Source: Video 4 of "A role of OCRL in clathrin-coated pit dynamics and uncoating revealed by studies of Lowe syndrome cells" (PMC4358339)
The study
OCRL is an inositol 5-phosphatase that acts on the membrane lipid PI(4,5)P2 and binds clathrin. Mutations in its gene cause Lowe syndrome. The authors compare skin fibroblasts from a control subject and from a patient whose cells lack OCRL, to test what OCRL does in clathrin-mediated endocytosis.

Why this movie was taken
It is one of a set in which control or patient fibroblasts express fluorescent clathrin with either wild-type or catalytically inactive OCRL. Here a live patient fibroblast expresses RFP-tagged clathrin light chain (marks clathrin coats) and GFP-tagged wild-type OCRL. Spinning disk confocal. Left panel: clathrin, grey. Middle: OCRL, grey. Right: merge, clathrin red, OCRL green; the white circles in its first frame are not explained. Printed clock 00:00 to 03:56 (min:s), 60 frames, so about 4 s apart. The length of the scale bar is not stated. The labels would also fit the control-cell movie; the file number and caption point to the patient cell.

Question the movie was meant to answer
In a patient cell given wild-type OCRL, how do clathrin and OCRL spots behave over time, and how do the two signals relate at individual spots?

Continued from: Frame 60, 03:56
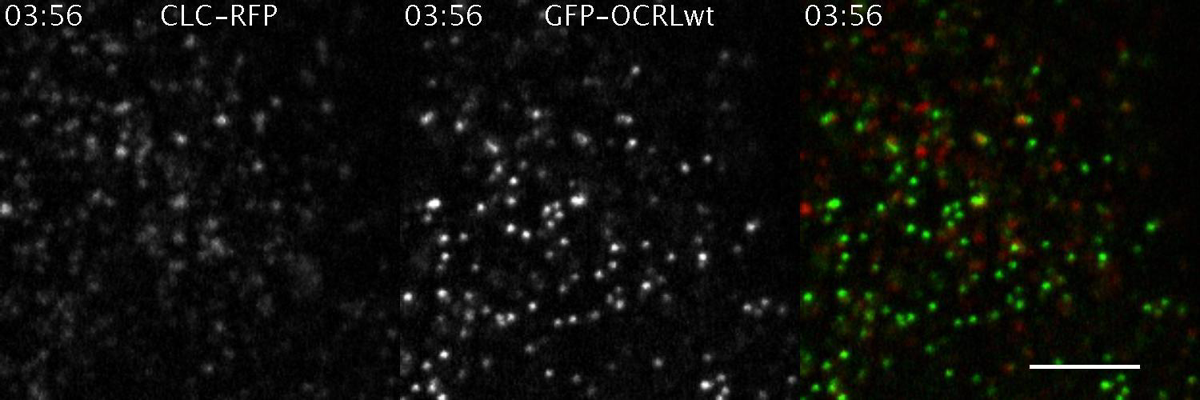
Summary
Clathrin assembles on PI(4,5)P2-rich membrane, and a new vesicle must then shed its coat; OCRL can help by removing the lipid's 5-phosphate. In this patient fibroblast, returned wild-type OCRL reaches many coats that already hold clathrin. Three of five followed coats gained OCRL by 00:20 and had lost both proteins by 00:36, with OCRL outlasting clathrin at two. The left-middle coat grew from near nothing, gained OCRL from about 00:52 and lost it abruptly by 01:32. The upper-right coat carried clathrin alone for about a minute, recruited OCRL at 01:00 to 01:04 and was nearly gone by 01:28. Unmarked coats repeated the sequence. Larger ones changed piecemeal (01:48 to 02:36), slowly (02:56 to 03:48) or in two rounds at the same site. Recruitment continued to 03:56. A few clathrin-poor OCRL spots lasted the whole movie, probably endosomes. The brightest clathrin dimmed by about two fifths, probably largely from bleaching, while detectable OCRL spots nearly doubled, so late overlap is less certain than early.

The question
The movie answers this largely for timing. Clathrin spots appear and disappear, and OCRL usually joins late, stays roughly 16 to 40 s at followed coats, and often briefly outlasts clathrin. The best evidence is 00:00 to 00:36 for three followed sites, 00:52 to 01:32 for the left-middle coat and 01:00 to 01:28 for the upper-right coat; 02:36 to 02:52 shows an unmarked example. The relation is not one-to-one: about 23% of clathrin spots carry OCRL at any moment, against about 4% expected by chance. One central site lost OCRL but kept clathrin (01:24 to 01:48), and an upper coat lost OCRL first (03:28 to 03:48). The same measure gives 21% in the control-cell movie and 64% in the patient cell with inactive OCRL, so the wild-type enzyme restores the control pattern of brief visits. That is one cell each. Automatically tracked clathrin lifetimes did not differ between the three movies, so rescue of turnover is not shown by that measure, and no untreated patient cell is available. Scission, focus and bleaching are not controlled.

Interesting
1. The followed coats differ in when OCRL arrives, even when clathrin is already present. The left-middle coat took about 50 s from near-undetectable clathrin; the upper-right pit waited at least a minute, then lost most of both proteins in roughly 24 s. Clathrin was already present at the other sites when filming began, so their waits are only minimum values. OCRL is recruited only after scission in mouse fibroblasts (PMC3062526), so its arrival may mark release rather than a stage of pit growth. Confidence is low to moderate, from few sites. Dynamin2 and a PI(4,5)P2 probe, under TIRF, would test it.

2. Some coats act as hotspots with repeated OCRL visits. The large left coat took OCRL twice (00:16 to 00:32 and 00:44 to 01:12) and lost clathrin in two steps. The bright central site kept its clathrin through one visit (01:16 to 01:44) and lost it with a second (02:36 to 02:52). They may release several vesicles in turn; coated structures can persist after scission in mouse fibroblasts (PMC3062526). Confidence is moderate, because endosomes could overlap them. Super-resolution or correlative electron microscopy could resolve the pits.

3. Two populations of OCRL spots differ in lifetime. Most last tens of seconds, but a close clathrin-poor pair above the central cluster is present for essentially the whole movie, one spot from 00:00 and its partner from 00:08. It lacks clathrin even early, when clathrin is brightest, so bleaching cannot explain it. These may be endosomes, perhaps a second site of OCRL action. Confidence is moderate, because no endosome marker is present. Rab5 or APPL1 co-imaging with labelled cargo, plus an OCRL mutant unable to bind them, would test it.

